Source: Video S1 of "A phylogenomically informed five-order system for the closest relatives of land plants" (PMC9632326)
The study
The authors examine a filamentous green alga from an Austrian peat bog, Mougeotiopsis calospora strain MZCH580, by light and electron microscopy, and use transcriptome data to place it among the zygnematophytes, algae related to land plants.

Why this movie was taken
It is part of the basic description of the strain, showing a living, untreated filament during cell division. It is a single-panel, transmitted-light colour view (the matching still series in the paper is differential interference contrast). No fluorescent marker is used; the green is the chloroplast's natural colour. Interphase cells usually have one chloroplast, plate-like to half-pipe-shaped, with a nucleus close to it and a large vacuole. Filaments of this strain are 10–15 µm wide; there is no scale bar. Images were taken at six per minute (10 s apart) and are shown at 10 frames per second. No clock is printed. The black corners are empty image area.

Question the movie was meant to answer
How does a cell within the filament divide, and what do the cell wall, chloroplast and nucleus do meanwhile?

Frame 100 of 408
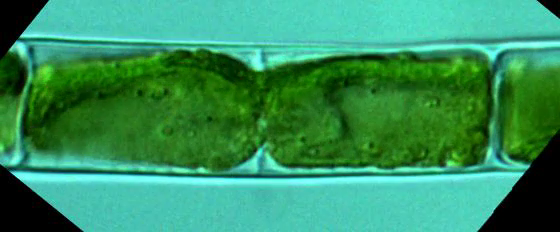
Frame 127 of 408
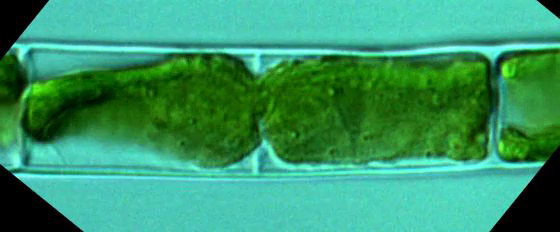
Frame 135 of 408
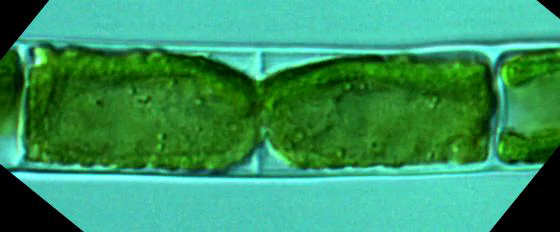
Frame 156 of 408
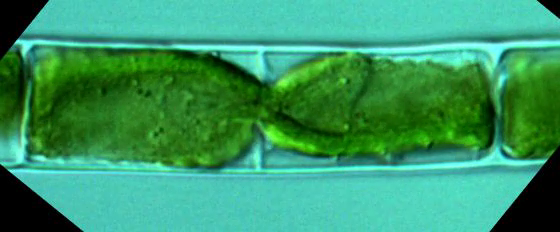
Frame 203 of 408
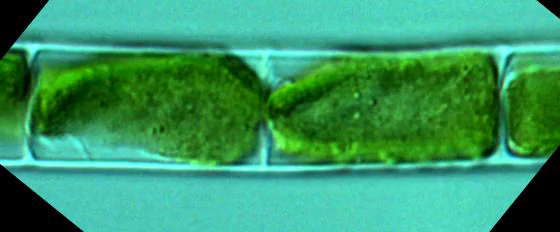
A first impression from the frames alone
Repeated rocking of the half-pipe plastid during and after its division. Seen: the left plastid repeatedly spreads face-on (105, 135, 215, 256, 280) and then curls against one side wall, mostly at its outer end (94, 127, 203, 245-247, 268-269). Notes put the later cycles at roughly 3-5 minutes. The neighbour's plastid also turns. Known: light can rotate the plastid in related Mougeotia using actin. Unexplained: repeated reversal under apparently constant illumination is not simple reorientation to a fixed light direction. Inference: possible causes are a spontaneous oscillator, an overshooting light-feedback loop, or competition between opposing actin tracks.

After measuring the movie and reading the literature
Algal chloroplasts swing back and forth for an hour
In two time-lapse movies of a filamentous green alga under a microscope lamp, the single chloroplast turned one way around the cell's long axis and then back, again and again every few minutes, in seven of the eight cells or daughter cells that could be followed, including non-dividing neighbours.

Mougeotiopsis cells usually hold one plate or half-pipe chloroplast. The first reader saw the left daughter's plastid spread face-on, then curl to one wall, repeatedly. The cause cannot be tested here, because no movie varies the light or blocks the cytoskeleton.

The movement itself is real. Kymographs show surface granules sweeping across the plastid and back. Texture tracking finds repeated reversal in 7 of 8 cells or daughter halves in two movies, including 3 of 4 neighbours; the S2 left neighbour barely swings. The 'curl' is mostly rotation about the long axis seen edge-on. In S1 both daughters reverse about every 14 frames (2.3 min), a 4-5 min cycle, shortening to under 4 min in the left cell; the right neighbour takes 9-10 min. Net rotation is a few per cent of the path. The filament wall shows no swings, imposed shifts are recovered, and lamp brightness and focus track the motion poorly. The right half moves at least as far as the left, contrary to the reader.

Regular timing is less general. Against a drifting-velocity simulation, intervals are more regular than chance in 4 of 7 testable cells, but at every analysis setting in only 2 of 7; three cells look random. 'Back-and-forth' is safe; 'clock' is not.

Coupling between the daughters is suggestive. Their inner ends move together early (S1 frames 0-134 r=0.48, p=0.005; S2 0-66 r=0.74, p<0.005), and not later. Unconnected pairs show no significant correlation over those windows. But mid-cell S1 gives p=0.052, a neighbour also correlates in S1 0-64 (p=0.03), correlations briefly return after apparent parting, and three S1 cells move together in frames 165-200. The moment of severing is not clearly visible.

The reader is right that one reorientation to steady light would not give repeated reversal. But light-feedback overshoot inside each cell remains nearly as likely as a spontaneous mover. Different periods under one lamp speak against a shared rhythm, not against feedback. Actin is inferred from Mougeotia.

The authors flag 'rotating chloroplasts' in the Video S1 legend. Figure 1F, the supplement text and searches of the article show no reversal or timing. The nearest opened paper, PMC4853393, describes actin-based, light-induced plastid rotation in Mougeotia. What remains new is sustained reversal in this alga and its timing, with the caveat that older literature was not reachable. Imaging in non-actinic light, with and without an actin inhibitor, would decide the cause.

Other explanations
1. Light-feedback overshoot within each cell: about 40%. For: related plastids rotate to light, and Mougeotia's edge-on plastids are read as a response to microscope light; S1 amplitude rises during filming. Mildly against: turning positions scatter, 0.14-1.22 of a swing, and the S1 right daughter's turning pose migrates. Integrated tracking also drifts, so this is weak. Needs non-actinic imaging; cannot be run.
2. Random direction switching with no preferred interval: cannot be rejected in 3 of 7 cells, and rejected at every setting in only 2 of 7. As the whole account about 20%; it overlaps with the best explanation and rival 1, being about timing, not cause.
3. Shared lamp or camera rhythm: about 3%; different periods and weak brightness correlation, but transient common motion exists.
4. Focus, stage drift or filament rolling: about 1%; wall has 0 half-swings, adjacent cells can move oppositely (S1 134-165 right daughter vs neighbour r=-0.73).
5. Recoil from the ingrowing wall: about 3%; neighbours without a new wall also swing.

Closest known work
PMC4853393 (opened; nearest): review; Mougeotia and Mesotaenium plastids rotate about the cell's central axis in light responses, using actin. Same movement type. New here: repeated reversal under unvaried imaging light, and its timing, in Mougeotiopsis.
PMC9632326 (source, opened): same movies, rotation noted in a legend only.
PMC9385824 (opened by keyword): edge-on, twisted Mougeotia plastids in stills, read as induced by microscope light.
Ten searches returned no report of oscillating plastid rotation in a zygnematophyte by title or opening. The older Mougeotia literature is mostly outside this collection and could contain it.

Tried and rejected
Rejected: one-way rotation, filament rolling, refocusing or drift, lamp flicker, duplicated or ping-pong frames, a weaker right half, plastid division as the cause. Narrowed after re-testing: 'regular oscillator in every cell' became repeated reversal in 7 of 8, with regular timing robust in 2 of 7; 'daughters decouple at severing' became suggestive only.

